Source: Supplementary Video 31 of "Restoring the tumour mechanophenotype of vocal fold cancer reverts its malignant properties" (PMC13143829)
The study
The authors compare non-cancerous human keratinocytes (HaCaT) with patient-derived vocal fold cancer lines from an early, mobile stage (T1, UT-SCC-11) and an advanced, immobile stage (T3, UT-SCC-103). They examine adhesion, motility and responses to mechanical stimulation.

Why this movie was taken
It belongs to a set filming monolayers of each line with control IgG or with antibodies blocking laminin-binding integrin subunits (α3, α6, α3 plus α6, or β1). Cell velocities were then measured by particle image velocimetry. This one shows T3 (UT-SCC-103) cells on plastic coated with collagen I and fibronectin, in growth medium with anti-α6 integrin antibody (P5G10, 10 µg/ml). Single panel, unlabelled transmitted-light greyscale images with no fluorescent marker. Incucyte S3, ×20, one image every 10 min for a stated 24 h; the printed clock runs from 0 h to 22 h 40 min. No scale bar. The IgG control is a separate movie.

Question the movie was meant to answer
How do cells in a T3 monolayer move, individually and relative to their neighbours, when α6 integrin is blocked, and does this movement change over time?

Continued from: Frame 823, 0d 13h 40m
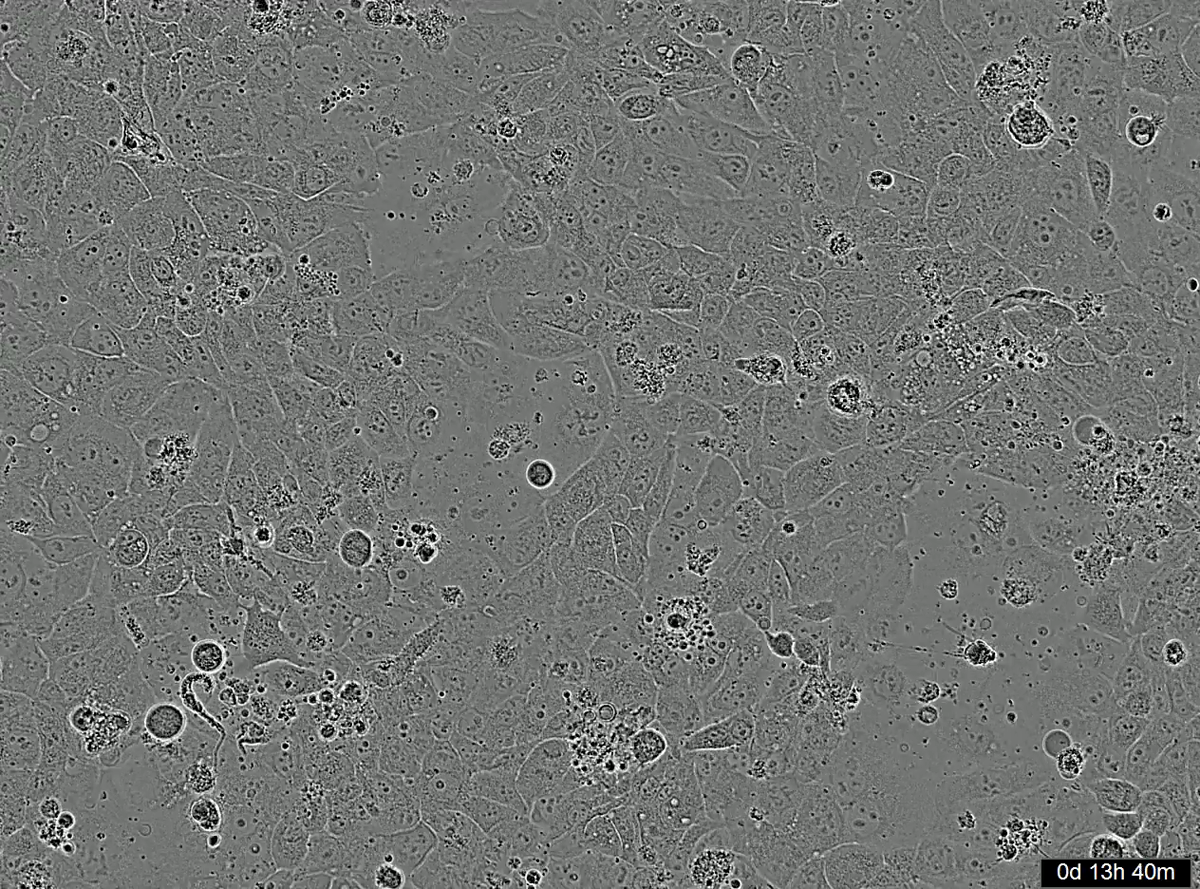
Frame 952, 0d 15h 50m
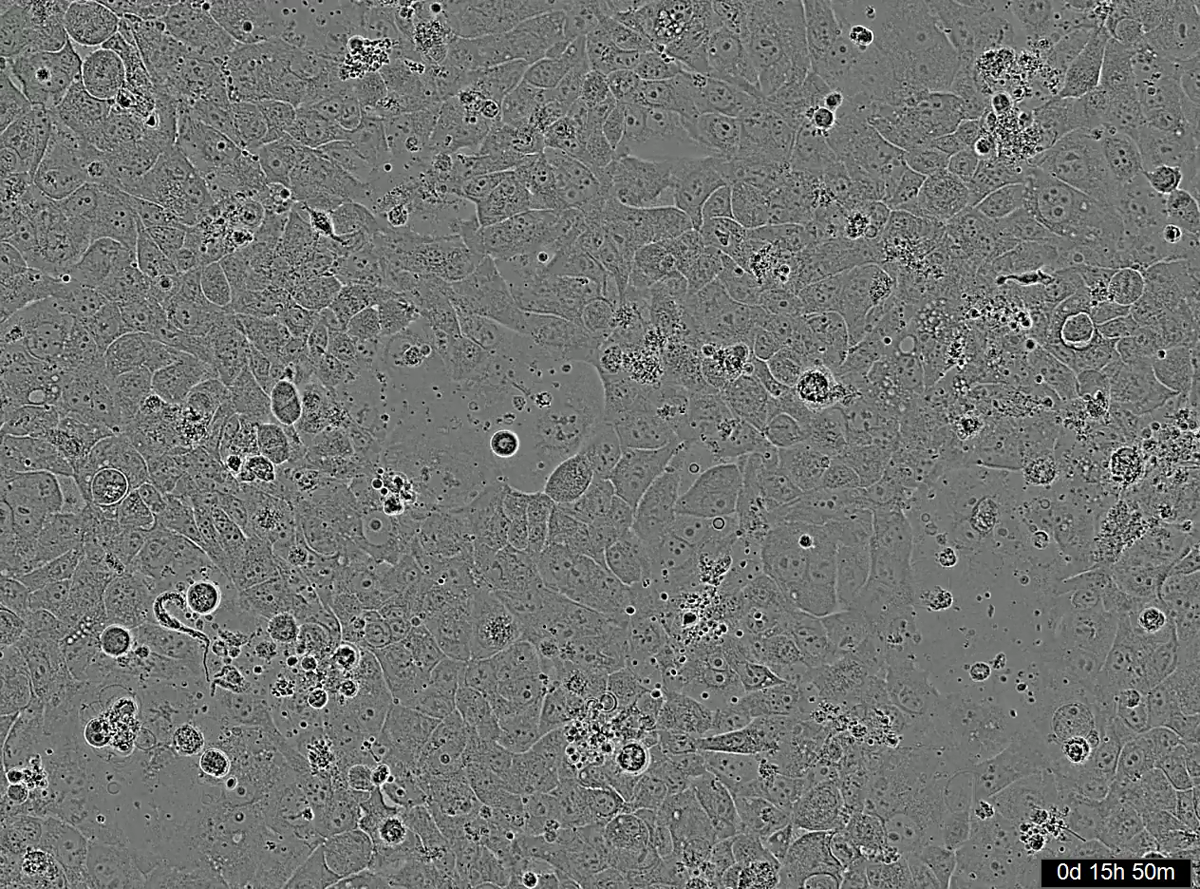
With α6 still blocked, the T3 sheet closes part of an earlier smooth area, and sister cells can regain grip at very different rates. The large lower-left sphere beside the crumpled strand divided by 14h 20m. One daughter tapered and flattened by about 15h 30m while the other is still round. By contrast, the round cell farther up became two tapered bodies by 14h 0m and had re-spread by 14h 20m. Next to the strand, a spread cell contracted to an oval by 15h 0m and was two small bodies by 15h 30m.

The undivided sphere at the upper right broke into small dark bodies between 14h 0m and 14h 40m and left mostly granules, which favours death over division.

The upper-middle smooth area was filled as neighbours advanced into it, so the stretching or tearing there was reversible. The whole left third moved upward by about a cell width, and the upper-middle cells rose too, while the free sphere drifted up and left, recovering part of its earlier descent, and the lower-central cluster barely moved. Neighbours thus travelled together over the left third but not across the field. Local traction probably changes direction as cells divide and re-spread.

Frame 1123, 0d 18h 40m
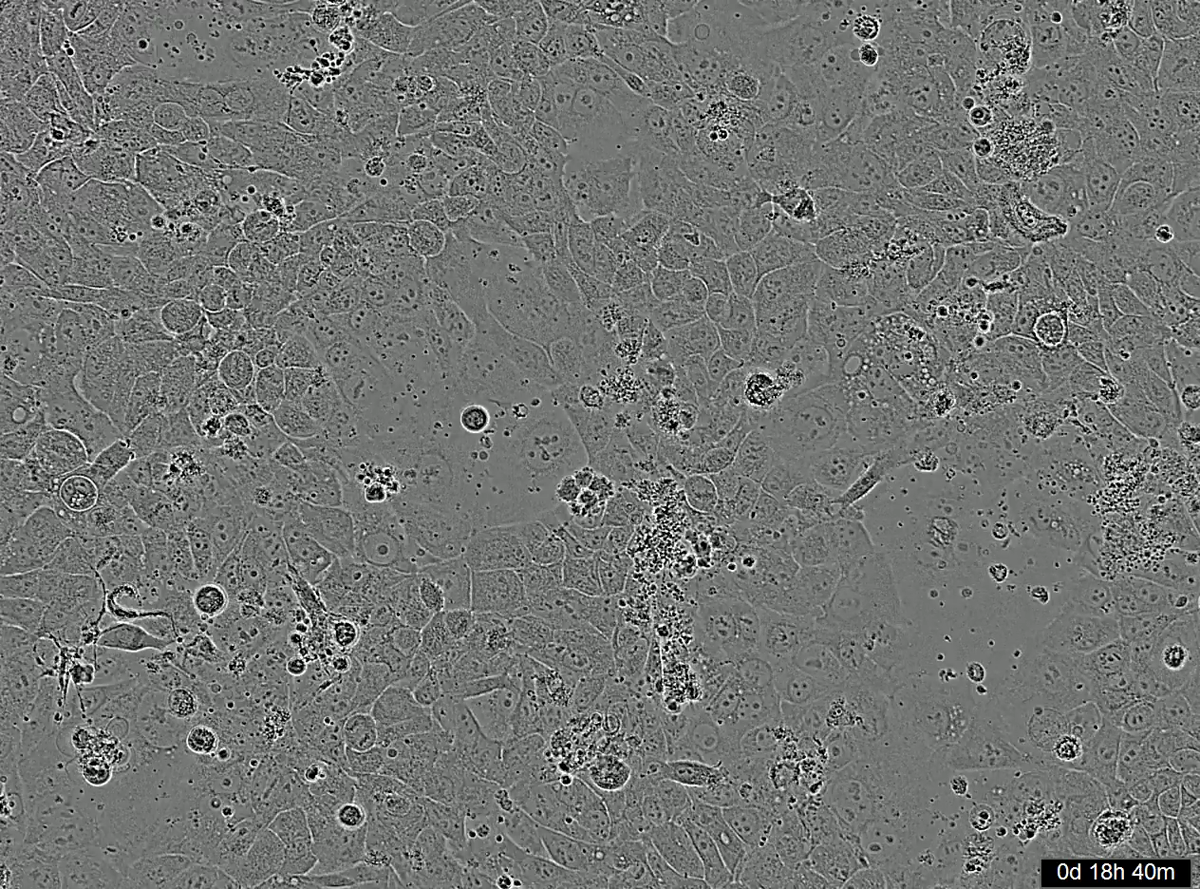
The T3 cells show how rounding ends while α6 stays blocked. The tapered cell on the rim of the smooth area beside the free sphere withdrew its tail slowly, was a smooth sphere by 18h 10m, turned ragged by 18h 30m and is a cluster of blebs at 18h 40m; a blebbing division, death in mitosis or apoptosis would all fit. Left of the long granular mass, rounded bodies at 18h 10m gave way to smaller angular and flattened cells, consistent with division and re-spreading. Beside the crumpled strand, a contracted body with branching fibres appeared by 18h 10m, probably retracting from residual matrix contacts.

The smooth area contains a nucleus-like cluster of nucleoli and a curved border, so at least part of it is a very thin, spread cell. Smooth, thin-looking cover has also grown in the lower right, suggesting that cells there are broader or thinner than those packing the left.

Leftward movement now includes the mid-sheet: a granular round cell moved most of a cell width, mainly between 17h 10m and 17h 40m, while lower-right cells barely moved. The unevenness favours bursts of local traction over steady collective flow.

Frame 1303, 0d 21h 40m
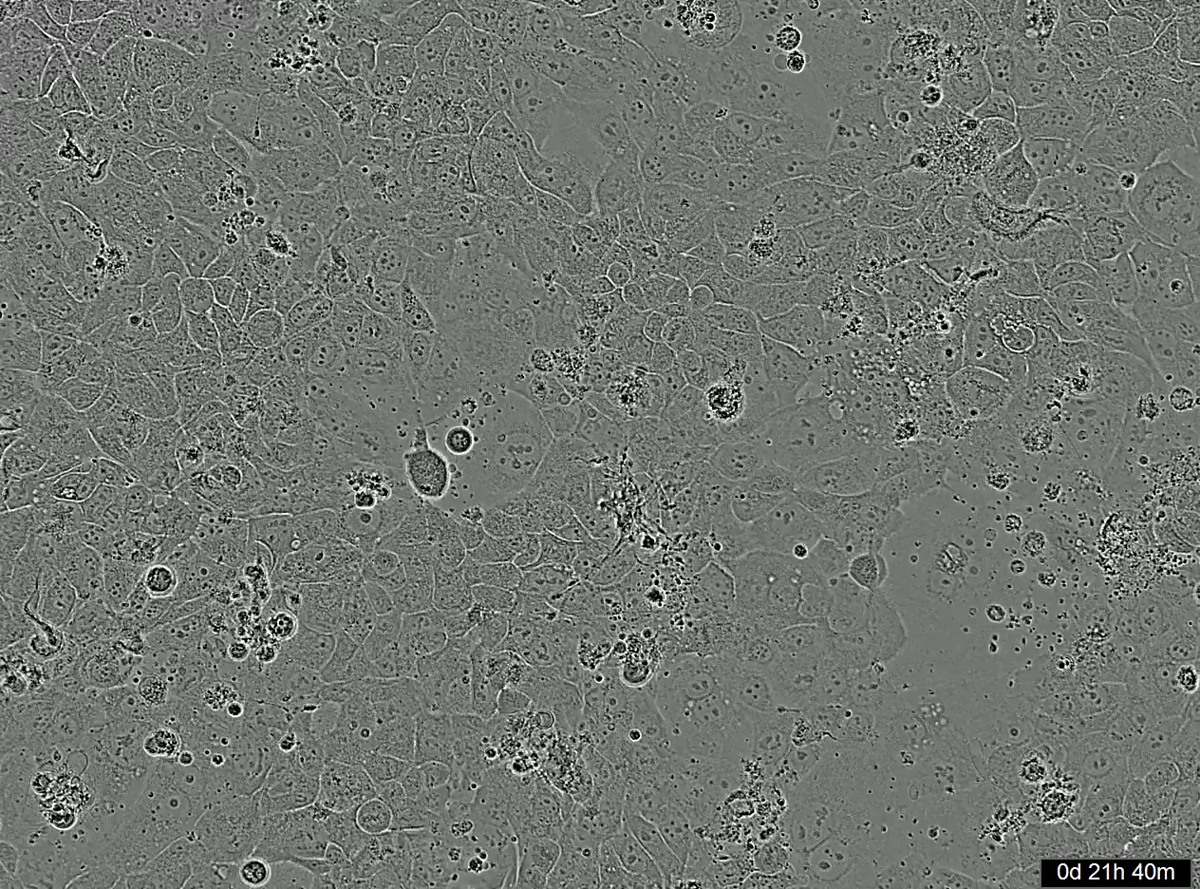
The T3 cells still contract, divide and regain grip while α6 is blocked, and some divisions may be abnormal. Beside the crumpled strand, thickened cells gave way to a multilobed rounded mass by 19h 40m, then to about three angular bodies that re-spread by about 21h 10m. That could be multipolar division, plausible in carcinoma, or adjacent cells blebbing together. In the right-hand thin area, a spindle became two bodies by 19h 40m and flattened within 30 min.

Beside the free sphere, a tapered cell drew in from a long trailing process at 21h 10m to an ovoid with a short tail by 21h 40m, so contraction outpaced its adhesion; mitotic entry is possible.

The blebbed rim cell from 18h 40m lost its relief by 19h 0m and flattened by about 19h 20m, leaving low cells and no lasting granular remains. That fits re-spreading, probably of daughters, better than death.

Leftward movement now reaches the upper-right and lower-left cells and a lower-right granular cluster, but the thin cell's nucleus in the right-hand area barely moved sideways. Streaming has broadened without becoming uniform.

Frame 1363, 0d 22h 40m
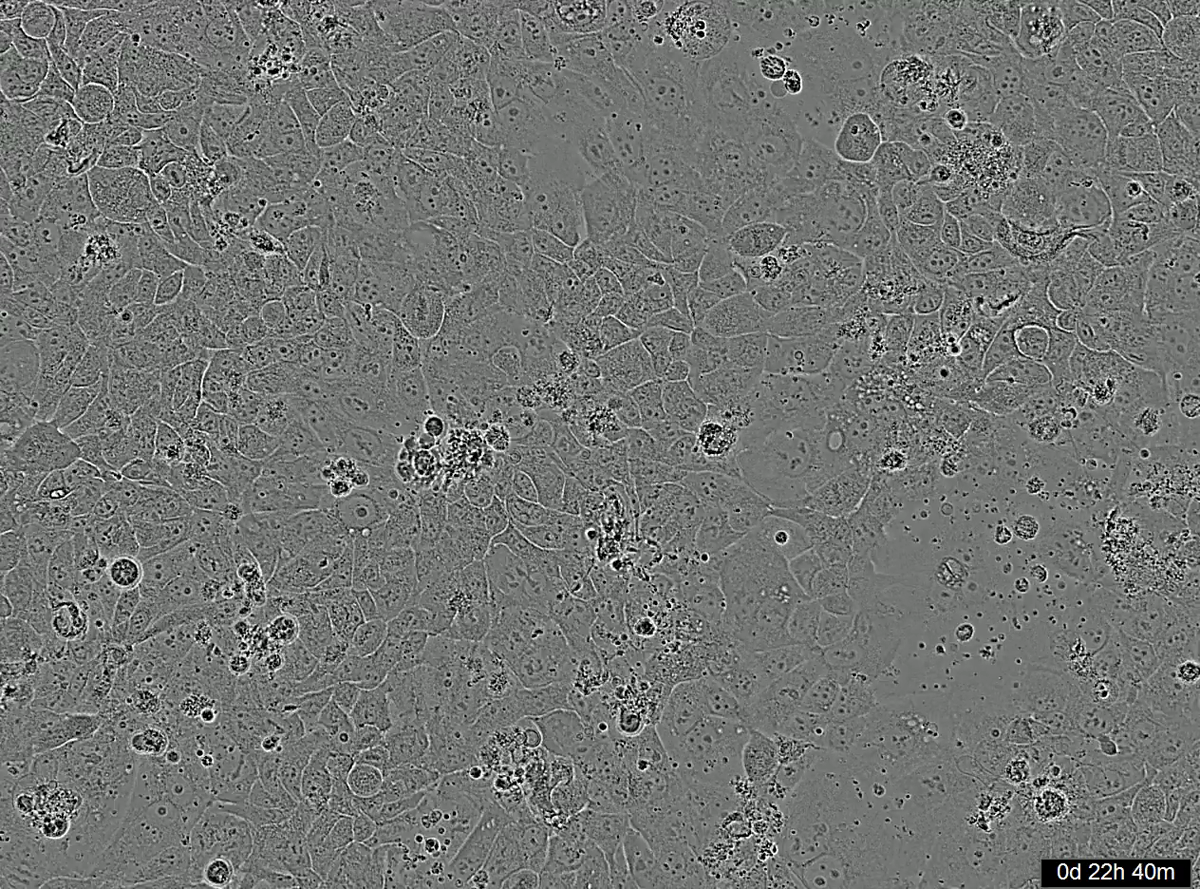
A very thin T3 cell lost its grip abruptly, and its neighbours claimed the space while α6 was still blocked. The broad cell beside the free sphere stayed flat until 22h 0m, became a bubbling disc by 22h 10m and a compact granular cluster by 22h 20m, most likely apoptotic. This confirms the smooth area there held a cell. Polygonal neighbours now cover most of its former area; in other epithelia, such closure accompanies extrusion of dying cells. The adjacent tailed ovoid was a sphere by 22h 10m and broke into blebbed bodies by 22h 40m, so mitotic death, apoptosis and blebbing division all remain possible.

Another cell, beside the granular debris right of centre, contracted and blebbed by 22h 10m, then flattened by 22h 30m, so blebbing is not always fatal. In the lower sheet, a rounded cell divided by about 22h 20m.

Left-side cells moved left, upper-middle cells down, and upper-right cells down and right, while the lower-right cluster barely moved. The movie ends with regional, divergent motion rather than sheet-wide flow.

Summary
These T3 carcinoma cells form a sheet whose movement balances matrix grip, cell-cell cohesion and actomyosin contraction. With α6 blocked, most stayed spread throughout, probably through collagen- and fibronectin-binding integrins and α3, although the movie cannot identify the receptors. Cells repeatedly released their grip, rounded, divided and re-spread, often within tens of minutes (for example 2h 40m to 3h 50m, and still at 22h 20m). Many blebbed as they divided; others fragmented and did not recover (1h 50m, 2h 20m, 5h 30m, 10h 10m, 12h 30m).

Movement was regional. The left side drifted left until about 7h 30m, slowed by 8h 30m, partly reversed by 10h 40m, and moved upward by about a cell width between 13h 40m and 15h 50m, while lower-right cells often barely moved. Smooth areas enlarged near the upper middle by 7h 0m and 12h 50m and later filled. At least part of the first was very thin cells, so these areas report stretching, and only possibly tearing. Leftward movement broadened from 18h 40m to 21h 40m. By 22h 40m smaller polygonal cells packed the left side, while broad, thin cells covered a growing part of the lower right.

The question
Individual T3 cells kept moving, with no sustained rise or fall in speed. By image velocimetry, local displacement averaged about 5 pixels, roughly a tenth of a cell width, per 10 min, and two-hour means stayed within about 10% of the overall mean. Net displacement was typically about a third of a cell width per hour. Relative to neighbours, coordination was local: velocity fluctuations were weakly correlated about two cell widths apart and uncorrelated by about six. Direction changed with time and region: leftward drift (5h 0m to 7h 30m), weakening and partial reversal (8h 30m to 10h 40m), divergence (13h 40m), upward motion of the left third (15h 50m), then broader but uneven leftward streaming.

In the IgG control movie of the same line, the same measurement gave a mean speed about 5% higher, the same short correlation length, and no sustained slowing. One field each, with about half of the image patches matched, cannot establish a small difference, but these two movies show no strong effect of α6 blockade on speed or coordination. Division and death were not compared with the control.

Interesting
First, blebbing usually accompanied division rather than death when the cell had rounded first: in several traced cases (such as 2h 50m, 5h 40m, 6h 40m, 8h 10m and 18h 40m) blebbed cells became pairs or re-spread within about 10–40 min. Broad or granular cells that fragmented directly from the spread state (1h 50m, 2h 20m, 5h 30m, 22h 20m) left granular remains. Polar blebs release pressure during cytokinesis in other cells (PMC6933522); unusually strong ones may mean high cortical tension or weak membrane-cortex attachment. I am fairly confident of the two outcomes, less of the cause; DNA, caspase and myosin reporters would test it. Scoring blebs as death from single frames would overcount.

Second, very broad, thin cells with prominent nucleoli persisted among small ones, and can look like gaps. One emerged from a smooth area by contracting at 8h 0m; another, near the free sphere, collapsed at 22h 10m and neighbours covered most of its area. They may be polyploid or senescent cells that resist streaming. Their presence is clear, their identity a guess; DNA content, senescence staining and traction microscopy would test it.

Third, one cell letting go can move its neighbours: the free sphere jumped most of a cell width in the same 10 min in which the thick cell beside it broke into two bodies (9h 20m). The many roundings may therefore feed the short-range, changing motion. This is a single clear case; mapping velocity around each rounding or division, with and without mitotic arrest, would test it.

